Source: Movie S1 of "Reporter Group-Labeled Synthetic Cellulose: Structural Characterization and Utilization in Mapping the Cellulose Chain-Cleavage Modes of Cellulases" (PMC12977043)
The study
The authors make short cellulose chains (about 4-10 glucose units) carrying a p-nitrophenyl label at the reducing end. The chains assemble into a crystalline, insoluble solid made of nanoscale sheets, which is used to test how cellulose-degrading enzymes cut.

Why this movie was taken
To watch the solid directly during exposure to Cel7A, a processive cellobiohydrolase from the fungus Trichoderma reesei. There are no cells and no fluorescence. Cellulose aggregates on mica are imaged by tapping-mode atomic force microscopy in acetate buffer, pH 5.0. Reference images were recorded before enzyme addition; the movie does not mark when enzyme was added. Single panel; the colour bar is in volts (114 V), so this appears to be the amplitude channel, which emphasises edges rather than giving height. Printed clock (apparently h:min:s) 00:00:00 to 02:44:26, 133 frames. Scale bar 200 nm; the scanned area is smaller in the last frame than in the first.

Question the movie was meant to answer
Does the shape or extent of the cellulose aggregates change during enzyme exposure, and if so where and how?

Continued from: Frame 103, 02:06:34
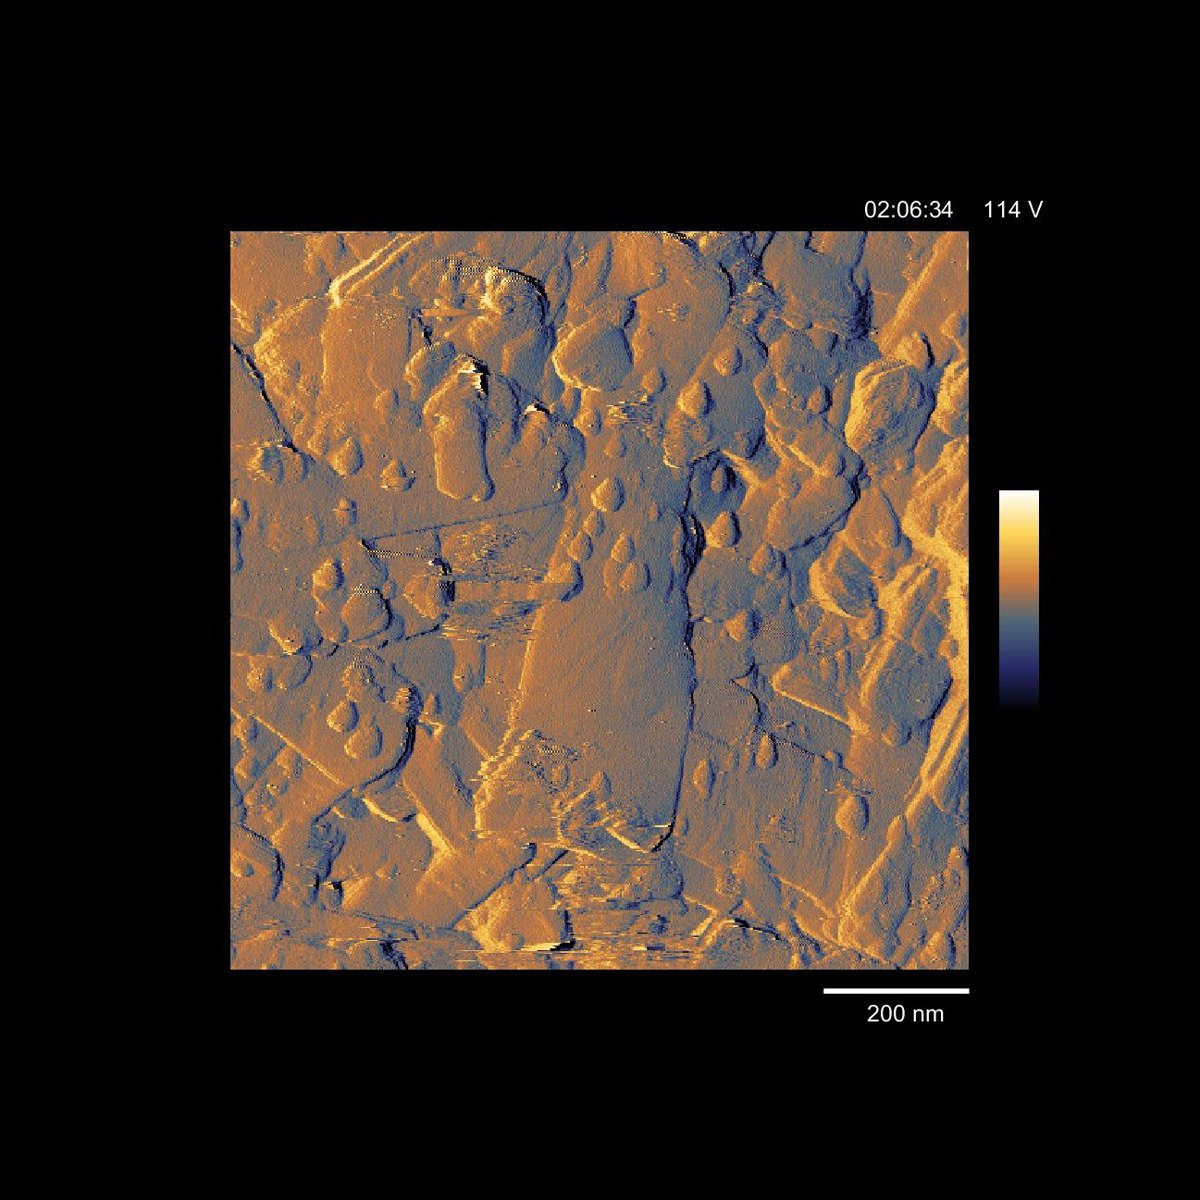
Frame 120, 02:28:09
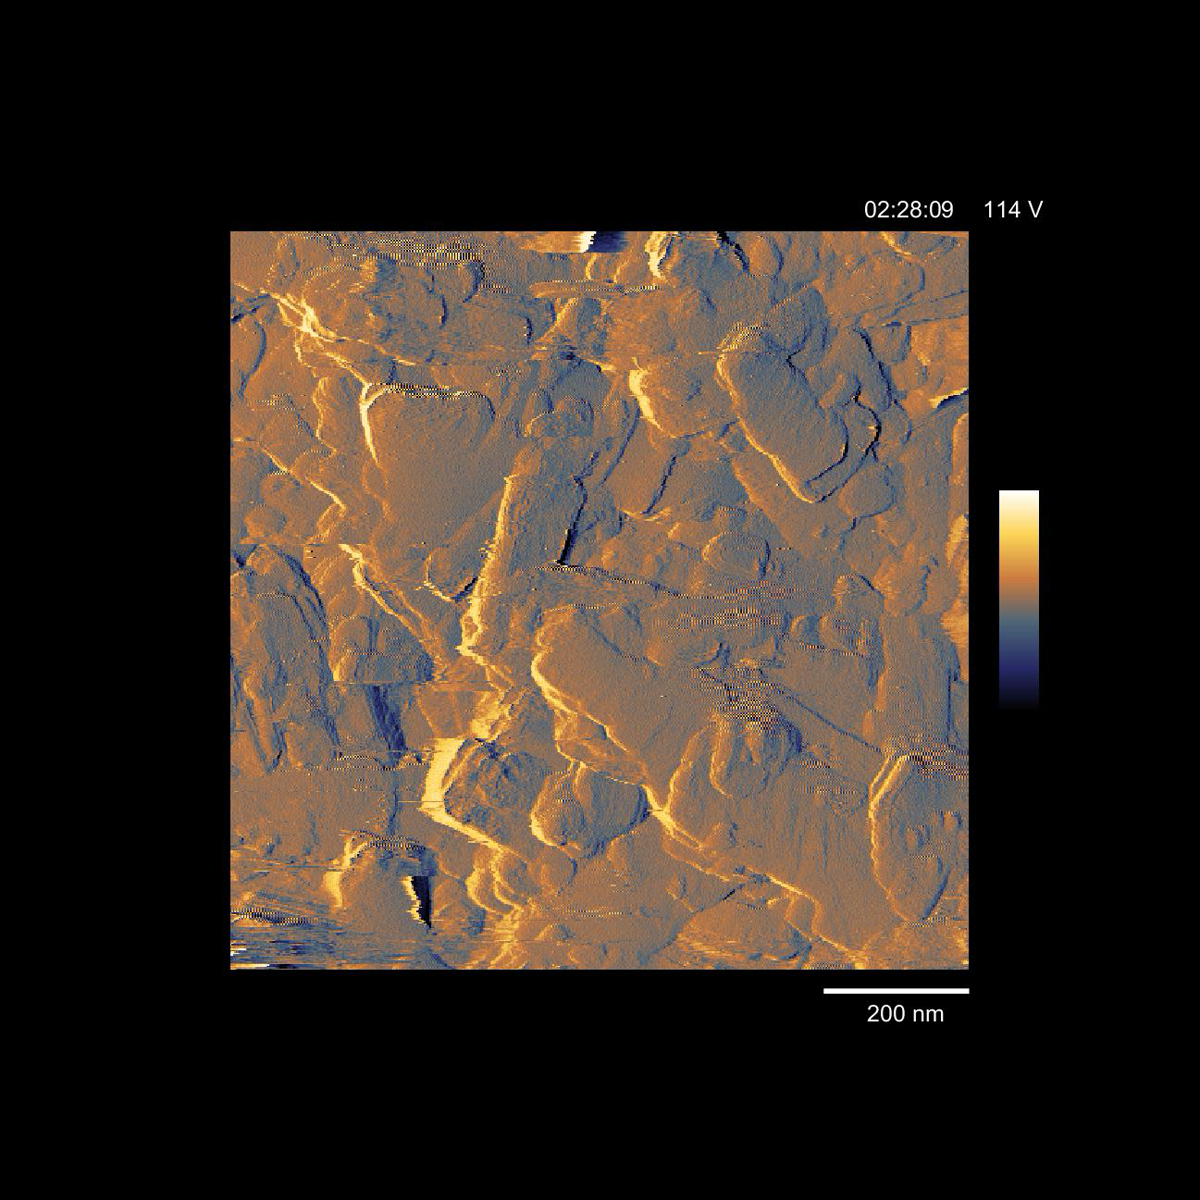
The bared sheet, the steadiest part of the solid for over an hour and a half, has finally given way as disruption spreads to deeper, firmly seated layers. Beside it, rounded bodies and plate borders are disturbed from about 2:14, and by 2:21–2:24 long steep steps run along and below its inner side, probably where overlying sheets slipped or peeled off. On the outer slope, the remaining ridged ribbons are gone by 2:24:35 and a broad, elongated plate stands nearby. The plate there that had been shortening recedes about 15 nm more by 2:13, then holds its rounded end until about 2:20, so slow end loss had continued only locally.

The sheet still has its long outline at 2:24:35, though ragged along its upper outer side, and one scan later, at 2:25:46, it is no longer recognisable while the ground around it stays in place. By 2:28:09 a narrow upright block and a lobed plate occupy its site, perhaps its pieces or layers once beneath it.

Loss of so large a sheet within about 70 s, from an outer side that had held within about 10 nm, favours breakage or delamination under the tip. Cel7A could have weakened the layers beforehand, including by thinning their faces, which amplitude contrast would not reveal, but digestion of this sheet remains unproven.

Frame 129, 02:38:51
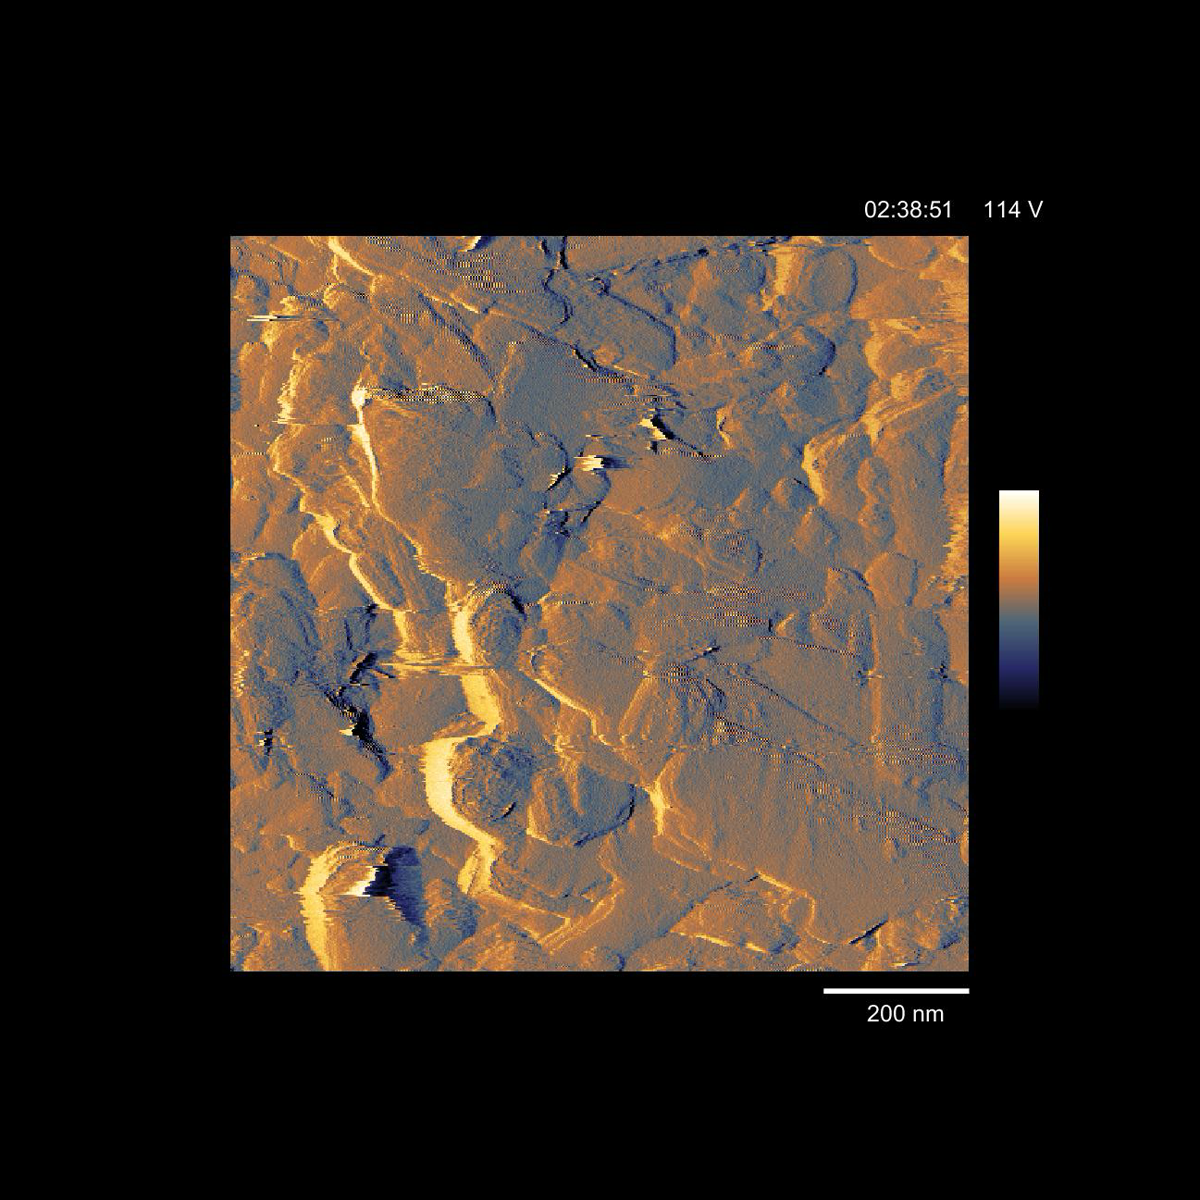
The cellulose keeps shedding whole plates, and the outer slope is now stripped. The broad plate there, roughly 220 nm long, is cut off mid-scan at 2:31:43, appears as two overlapping plates by 2:34:06, jumps mid-scan again at 2:35:17, and is largely gone a scan later. It leaves ragged pieces, then lower, straight-edged sheets by 2:38:51. Splitting before departure suggests stacked sheets slid apart. A rounded platelet farther down, about 100 nm wide, also vanishes between 2:35:17 and 2:36:28.

The upright block left by 2:31:43, so it was a loose fragment. The lobed plate mostly stays, which fits a layer once beneath the lost sheet or a piece that lodged. The triangular plate beside it holds its outline until 2:35:17, then its inner side becomes scalloped and ragged over the next three scans. Local cutting could notch a rim this way, but small pieces shifting along that side make slipping as likely.

Two rounded bodies beside the steep step barely move, so detachment is selective. The one-scan losses favour tip-driven delamination; Cel7A may have weakened contacts between sheets, but no clean, steady rim retreat is resolved here.

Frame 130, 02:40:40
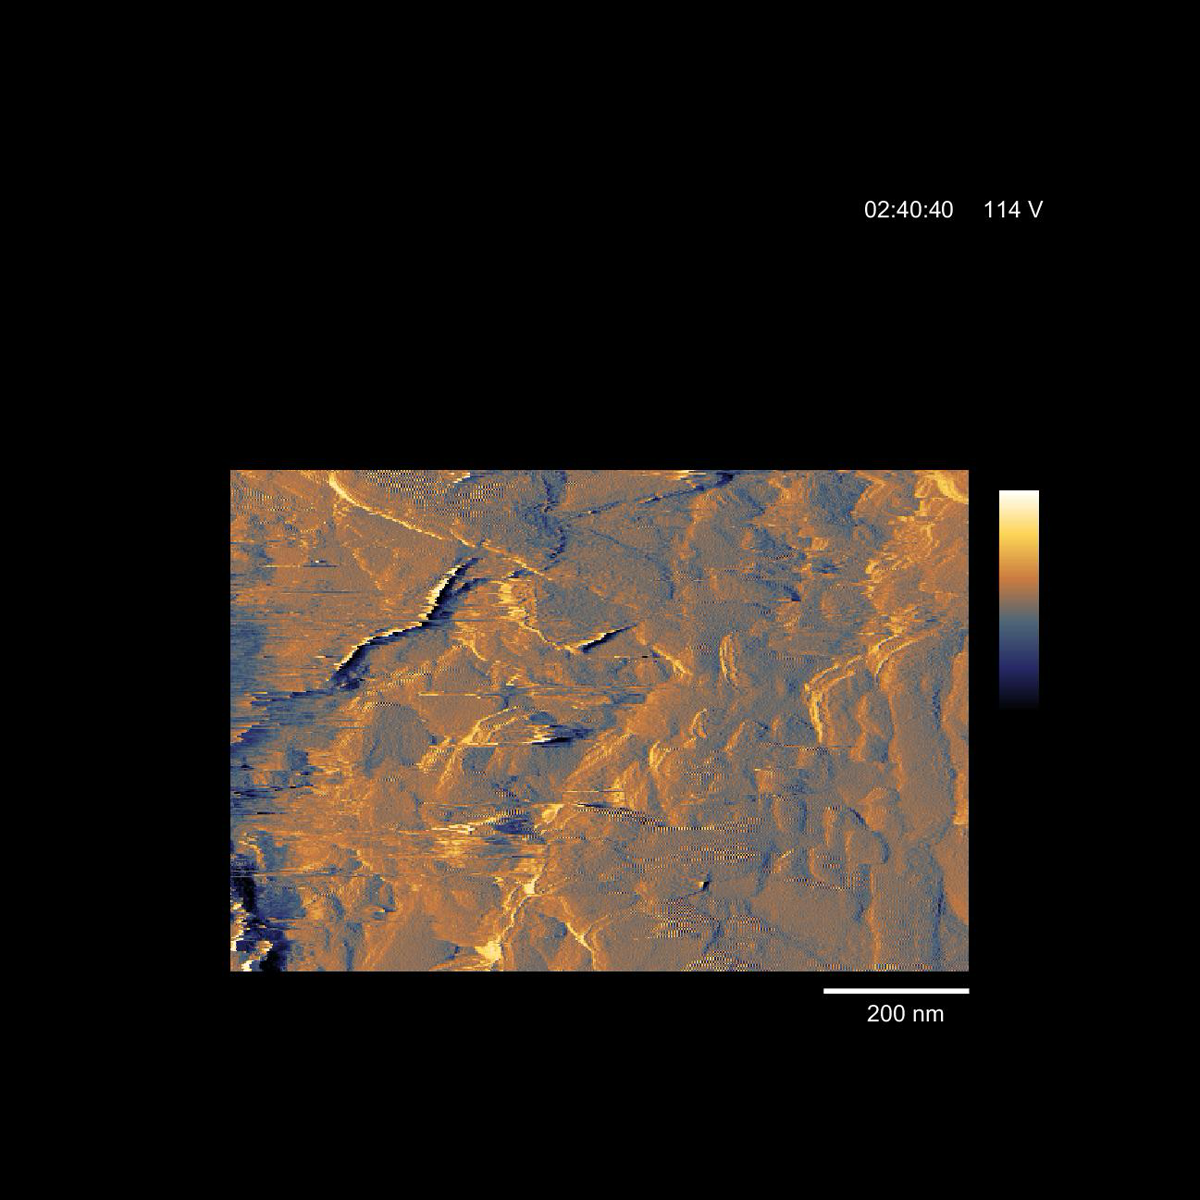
The solid has delaminated again, and the triangular plate and the steep step below it are no longer recognisable. A smaller rounded body and ridged, streaked pieces now occupy the plate's site, where neither of its long borders can be traced. The upper of the two rounded bodies beside the step is also not identifiable, so its apparent firm seating did not last. The lower one is outside the shortened scan, so it cannot be counted as lost.

A steep oblique feature about 240 nm long now crosses the terraces above the plate's former site. It may be a gap between separating stacks or a sheet tilted on edge. The sheet border above it and the curved plates across the field persist, so disruption is still local.

Such extensive change within about 2 min, with the plate already ragged on its inner side, favours slipping or breakage under the tip over chain-by-chain digestion. Prior weakening by Cel7A remains possible, but poor tracking in this zone obscures some outlines.

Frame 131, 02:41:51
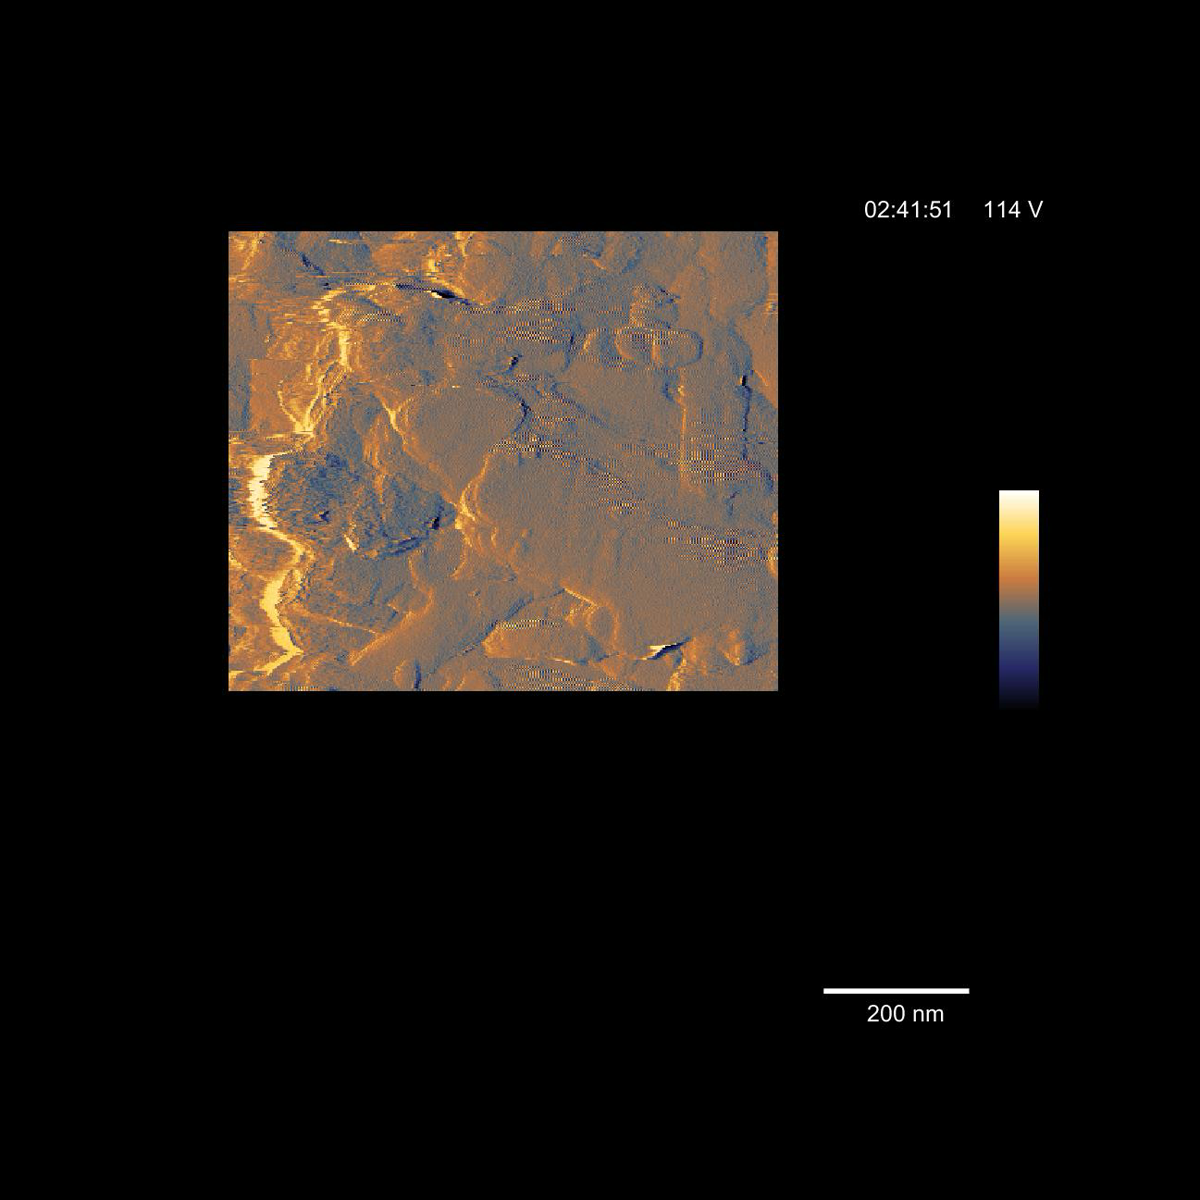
The cellulose has not collapsed or been replaced: the scan has returned to the lower outer part of the ground last seen at 2:38:51, and only its upper part overlaps the view of 2:40:40. On this familiar ground most of the solid has held for three minutes. The textured rounded body, the lobed plate next to it, the steep rim beside them, the ridged junction and the broad smooth sheet, at least 400 nm wide, all keep their mutual positions. The rough, ragged look of the body and plate was already there at 2:38:51, so it is not fresh pitting by Cel7A.

What has changed lies higher on the steep step. The upper rounded body is not there, and a bright ragged ridge runs through its place, confirming that its seating failed while the lower body, which had only been outside the previous scan, stayed. The triangular plate's site is mostly outside the view, so its loss cannot be re-examined. Beside the outer border, an oval pair about 120 nm across is well defined.

Neighbouring bodies a few hundred nanometres apart thus behave differently: one is lost, the other survives with its texture intact. That patchiness fits local differences in attachment under the tip; enzyme weakening at particular contacts could give the same pattern.

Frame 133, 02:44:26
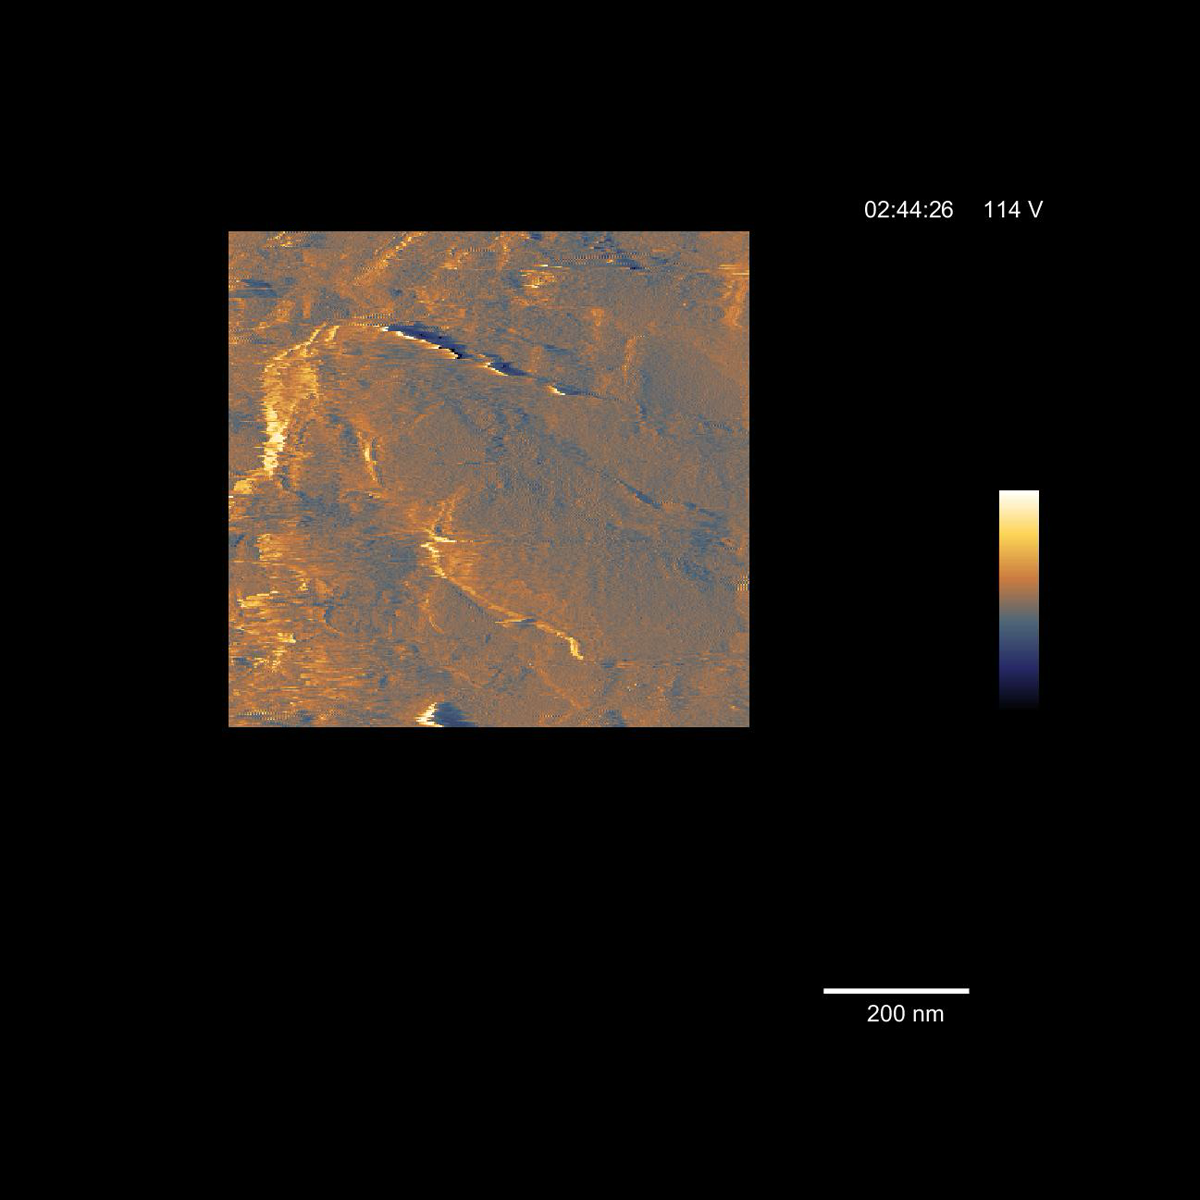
The cellulose is still loosening between its layers. By 2:43:02 the rim of the broad smooth sheet resolves into two or three parallel steps roughly 20–40 nm apart, so stacked sheets there have probably slipped or been stripped at their edges. The plate below it turns ragged, and the oval pair loses definition. By 2:44:26 the steps read as one steep border, within about 20 nm of its earlier place after drift, so lasting rim retreat by Cel7A is not resolved here.

A short steep edge near the upper junction now extends to about 280 nm, perhaps a newly opened gap or the rim of a displaced sheet. The long straight sheet border and the rough patch are hardly recognisable, but softened detail across the field suggests changed tip contact, so neither counts as lost.

The movie thus ends with whole sheets still parting, probably driven by the tip. The slow end and rim retreat of small, thin pieces between about 1:12 and 2:13 remains the best candidate for Cel7A digestion; this final ground neither adds to it nor rules it out.

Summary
Short, p-nitrophenyl-capped cellulose chains form stacked sheets here. If they pack like related cellulose II (PMC11322998), chain ends lie on the broad faces and chain sides at the rims. Cel7A would thread a chain end into its tunnel and release mainly cellobiose; neither its binding nor its cutting is visible.

The solid changed in two ways. First, whole pieces shifted and left. A tall upright body was largely gone by 4:23; the central aggregate restacked from about 17 min and came apart between 39:02 and 48:33, baring a broad sheet. An outer ribbon bowed and left (1:54–2:03), and the bared sheet was lost in one scan after 2:24:35. More plates slid apart until about 2:40.

Second, from about 1:12, small thin pieces shrank from ends and rims. A rod-like platelet, steady at about 105–110 nm for an hour, was gone by 1:33. A thin shelf receded and was lost, a lobed sheet narrowed to under half (1:41–1:46), and a narrow sheet was notched through in about 5 min from 1:52. A plate toward the outer slope shortened by about 45 nm between 2:03 and 2:13.

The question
Yes, shape and extent change. Abrupt shifting and detachment begin at loose pieces on the central aggregate (0:00:00, 0:34:12, 1:05:12) and later reach firmly seated sheets and ribbons (2:06:34 to 2:38:51). Gradual retreat appears at ends and rims of small, thin pieces (1:24:16, 1:46:22, 2:06:34), while the bared sheet's outer side stays within about 10 nm until it fails. The gradual losses fit Cel7A digestion; the jumps fit tip forces better. Cause is not proven: enzyme addition is unmarked, no enzyme-free control is shown, and amplitude contrast would hide face thinning. The last frame shows a smaller part of the earlier ground, so it cannot measure total loss.

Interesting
1. Gradual retreat was not seen on the rod or shelf for an hour, then appeared at several separate sites. Enzyme arrival or slow build-up could explain this; so could a changed tip. Confidence: moderate for late onset, low for cause. Test: log enzyme addition, and compare inactive Cel7A at matched tip force, with height images and released sugars.

2. The solid often fails between sheets, as parallel steps and splitting plates suggest. Bonding between sheets may be weaker than within them, perhaps because p-nitrophenyl groups alter stacking. In bacterial cellulose, a related Cel7A alone did not split ribbons (PMC5815216), which favours the tip here. Confidence: moderate for weak interlayers, low for the label's role. Test: compare labelled and unlabelled sheets without enzyme.

3. Small thin pieces were consumed while thick sheets and many rounded bodies stayed. Thin pieces may expose more chain ends for their mass, or simply have less to lose before vanishing; the bodies are too large for most to be single Cel7A molecules. Confidence: low. Test: measure retreat rate against thickness, and image with labelled Cel7A.

